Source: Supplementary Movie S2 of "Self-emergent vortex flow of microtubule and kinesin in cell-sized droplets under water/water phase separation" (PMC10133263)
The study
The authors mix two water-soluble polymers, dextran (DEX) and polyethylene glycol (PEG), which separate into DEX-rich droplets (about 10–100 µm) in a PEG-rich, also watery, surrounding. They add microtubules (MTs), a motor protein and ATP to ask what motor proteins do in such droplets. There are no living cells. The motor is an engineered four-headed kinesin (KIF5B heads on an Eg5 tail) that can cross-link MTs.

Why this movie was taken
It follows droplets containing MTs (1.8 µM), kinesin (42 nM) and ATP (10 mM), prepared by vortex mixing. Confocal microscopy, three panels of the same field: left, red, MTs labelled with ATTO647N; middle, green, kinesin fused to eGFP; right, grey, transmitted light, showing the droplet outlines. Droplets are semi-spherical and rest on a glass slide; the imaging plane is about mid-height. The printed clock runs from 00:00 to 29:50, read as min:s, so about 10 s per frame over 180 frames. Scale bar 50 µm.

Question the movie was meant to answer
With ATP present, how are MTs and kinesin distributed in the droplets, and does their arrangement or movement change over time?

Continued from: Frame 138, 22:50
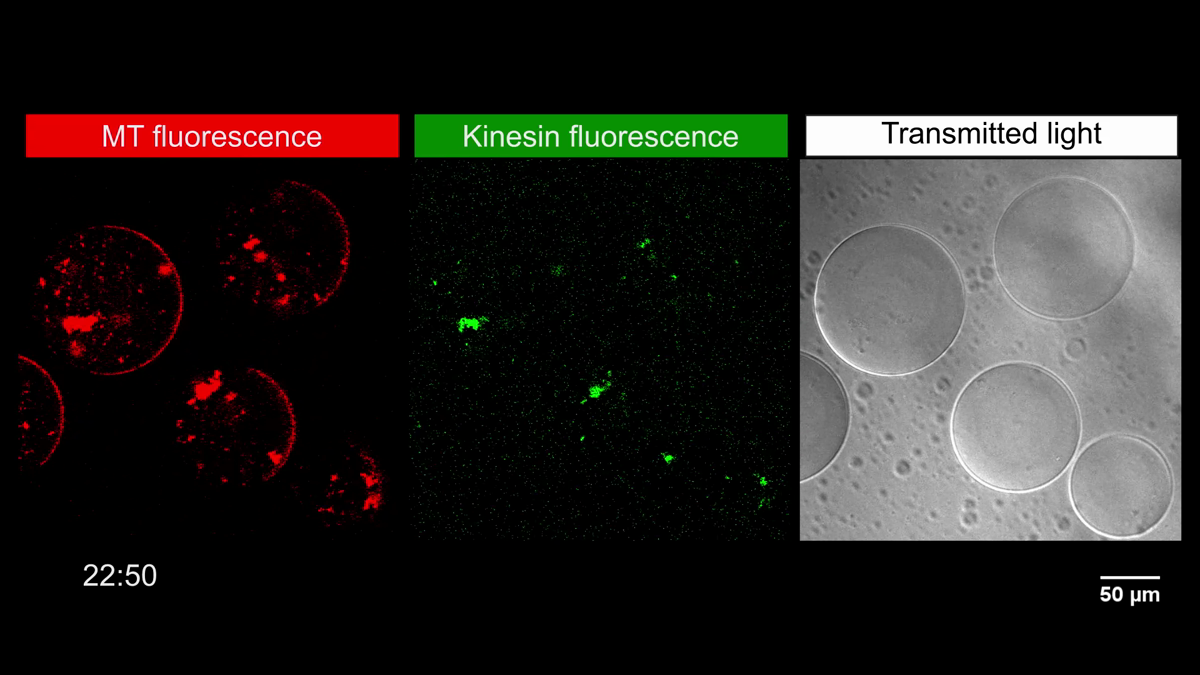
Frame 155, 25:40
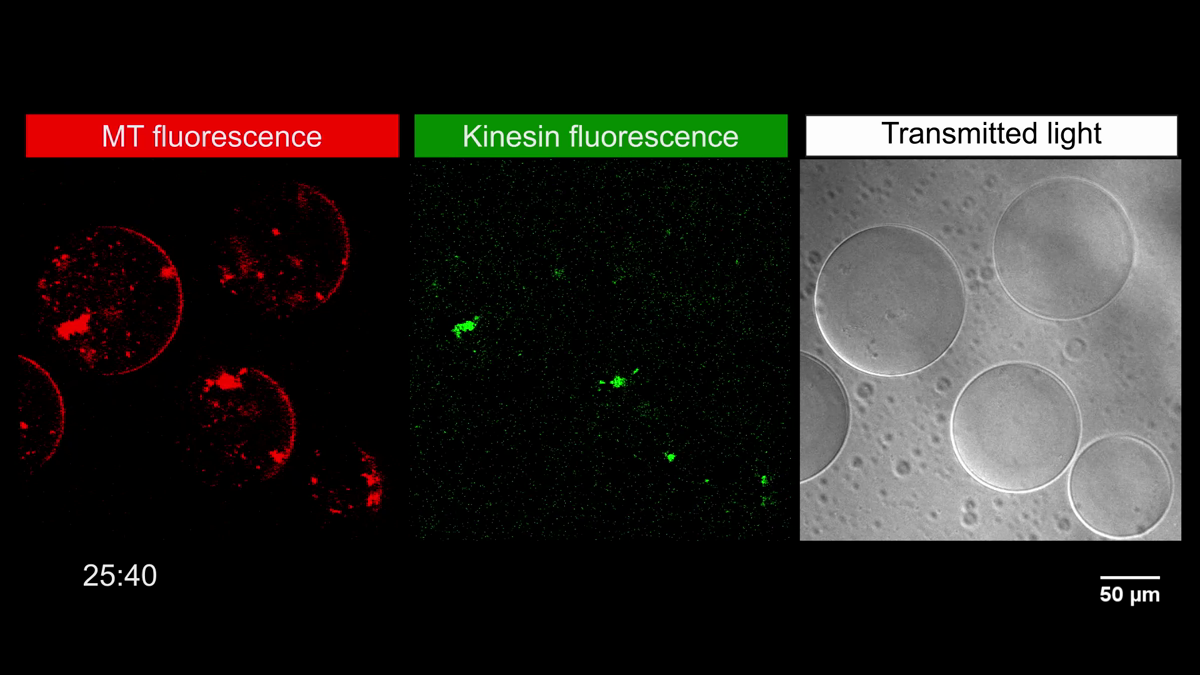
The two-loop circulation now carries the merged MT–kinesin mass 15–20 µm along the central droplet's edge, at about 0.1 µm per second, until it lies flat beside the end of the MT-rich rim. The mass rotates but stays whole and keeps a bright kinesin core, so its links still withstand the flow. Ahead of it, the old arc spreads into a faint diffuse patch that still carries weak kinesin and moves inward, as expected where the loop turns back; part of it has probably left the section. The lower rim bundle remains stalled with its kinesin.

In the upper droplet, the two neighbouring MT masses slow near the upstream pole, then turn diffuse after about 24:40. Kinesin fades first, probably because its weaker signal reaches noise sooner. Flow that divides at the pole could carry them above or below the section, though real loosening is also possible.

The smallest droplet shows a return stream too: a small kinesin-bearing clump travels about 17 µm upstream while the rim mass stays. In the largest droplet, edge streams near 0.05 µm per second oppose a return of about 0.07. Its main clump drifts a few micrometres upstream and turns by about 20 degrees at constant area, kinesin turning with it, like a cohesive network in a shearing flow. No asters or extending bundles appear.

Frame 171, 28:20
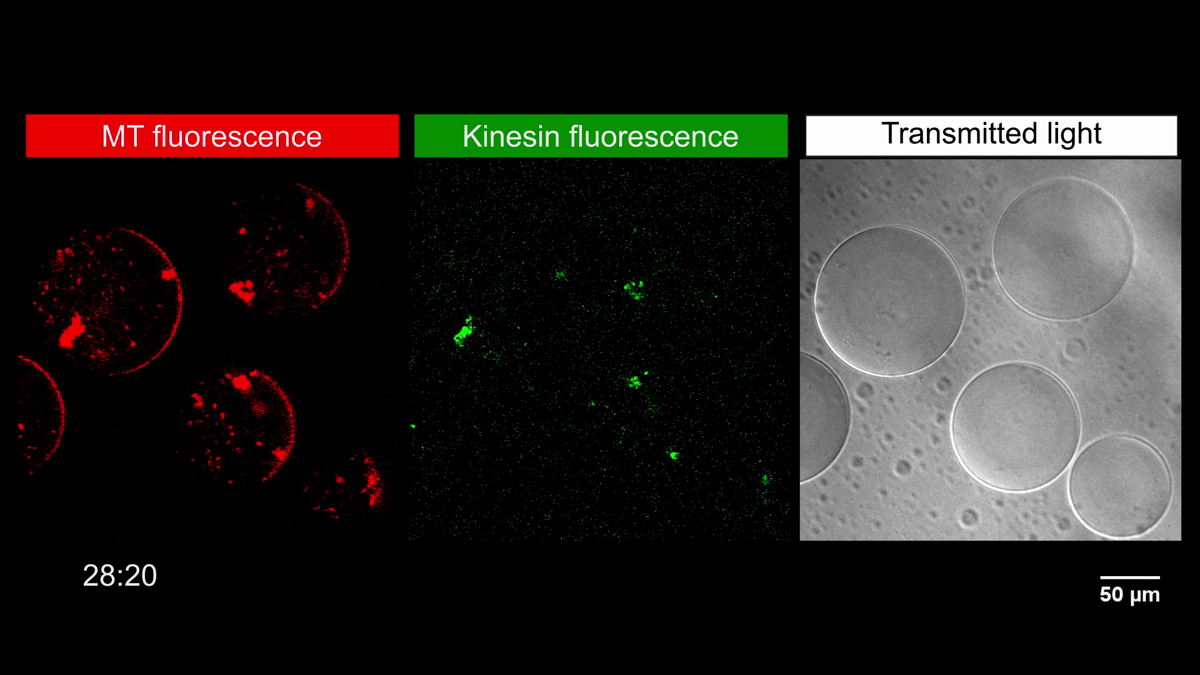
The upper droplet now repeats the gathering seen earlier in the central one. Beside its upstream pole, a brightening MT piece and a separate spot close from nearly 30 µm apart into contact by about 27:30, forming a branched mass that begins to turn along the lower edge. Kinesin becomes detectable there by about 26:00 and ends as several spots on the same MTs. Its return makes out-of-section movement a better reading of the previous fade than complete loosening. Return flow delivers material: a small kinesin-bearing mid-droplet clump travels steadily upstream at nearly 0.2 µm per second. Cross-linking motors or crowding probably secure the contacts, and motors could also pull them closed.

In the central droplet, the MT–kinesin mass slides about 12 µm along the edge and rounds up as its trailing arm shortens. Its visible area falls by more than a third, so part of it is probably leaving the section. The lower rim bundle stays stalled. The largest clump turns by about 30 degrees with its kinesin and begins to follow the edge.

In the smallest droplet, the small clump that had travelled upstream reverses and comes back about 20 µm, dimming on the way, so it has probably turned through another plane of the loop. The rim mass there loses some signal in both channels, probably by moving partly out of the section.

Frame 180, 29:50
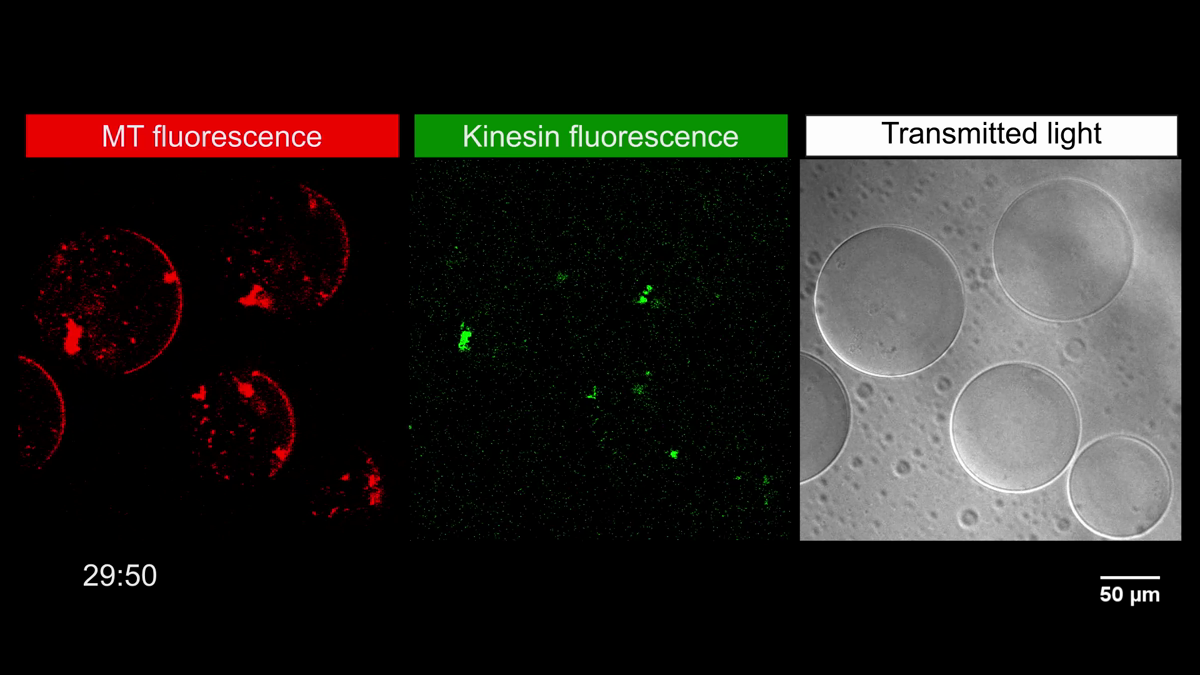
Circulation carries the upper droplet's new MT–kinesin mass about 12 µm along its lower edge, while the return stream through the middle reaches about 0.2 µm per second, some three times its early speed. The mass turns but stays joined, trailing a diffuse MT fringe, so cross-links or crowding probably hold it against the flow. In the central droplet, the merged mass leaves the rim, moving about 7 µm inward as it shrinks and its kinesin dims. The old arc took the same path before fading, so this is probably where the loop turns inward or out of the section. At the upstream pole, a small MT piece becomes brighter and gains clearer kinesin, perhaps starting another gathering.

The largest clump and its kinesin turn upright together, completing nearly half a turn since about 05:00 with little change in area. That droplet's MT layer now covers little more than half its edge, on the same side as its neighbours', suggesting a shared bias in direction.

Over 30 minutes, kinesin is brightest on MT bundles, but averaged frames also show it weakly on the MT-rich interface and not where the MTs have withdrawn. The layer gathers into a cap as circulation speeds up. Motors at the interface could therefore drive the flow, but without an ATP-free comparison this remains unproven.

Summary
The DEX-rich droplets confine MTs, which form internal bundles and coat the water-water interface. Four-headed kinesin can bridge MTs; it is brightest on the bundles and weakly present on the MT-coated interface. At 00:00, scattered MT clumps, some kinesin-bearing, lie inside a nearly continuous MT rim. The contents already move: the central droplet starts as a single vortex, and by 08:40 the central and upper droplets have opposed streams, along the interface toward one side and back through the middle.

From about 11:30 two mirrored loops are clear, the largest droplet following more slowly. Meanwhile the interfacial MT layer slides in from both flanks and gathers into a cap on the downstream side, covering about half the edge or less by 29:50. The return flow quickens from about 0.05 to nearly 0.2 µm per second in the central and upper droplets, and from about 0.03 to 0.1 in the largest. Flow merges bundles at the upstream pole of the central droplet (15:30–17:40) and carries the mass round the edge until it turns inward at 29:50. In the upper droplet two touching masses part by 22:50, and a new mass gathers by 28:20. The largest clump makes nearly half a turn as a cohesive network. No asters appear.

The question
With ATP present, MTs occupy both bundles and interface, and kinesin follows them, brightly on bundles and faintly on the MT-rich rim (averaged frames). The arrangement changes: bundles tighten and merge, and the rim contracts into a one-sided cap, early in the upper and central droplets and from about 09:00 in the largest. Movement becomes organised into paired loops that accelerate throughout; the smallest droplet is harder to read because one section cannot follow material in depth.

The movie does not by itself show that motors drive the flow; that needs ATP-free and motor-free controls. A companion recording with the same motor and ATP but twice the MTs shows complete rims, nearly stationary clumps and no circulation, so circulation is not an inevitable drift of such droplets.

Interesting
First, the cap may be the engine. Motors contracting the interfacial MT layer could drag fluid toward it, as contracting actomyosin layers on droplets produce directed flows (PMC7349012); alternatively, flow of other origin sweeps MTs downstream. I am sure the layer gathers, because its texture slides and its surviving side brightens while total signal falls, but less sure of cause. Inactivating the motor, or bleaching marks on the cap, would separate these.

Second, kinesin on the rim is easily missed. It appears only on averaging here, yet in another companion recording at the same concentrations it plainly coats the MT cap. Bundles may simply hold more filaments. Kinesin normalised to MT signal would test whether motors prefer them.

Third, all caps face the same way, and most do in a further companion recording, so something shared, perhaps a gradient, tilt of the slide or PEG flow, may set direction without powering the flow. Rotating the chamber and adding tracer beads to both phases would test this.

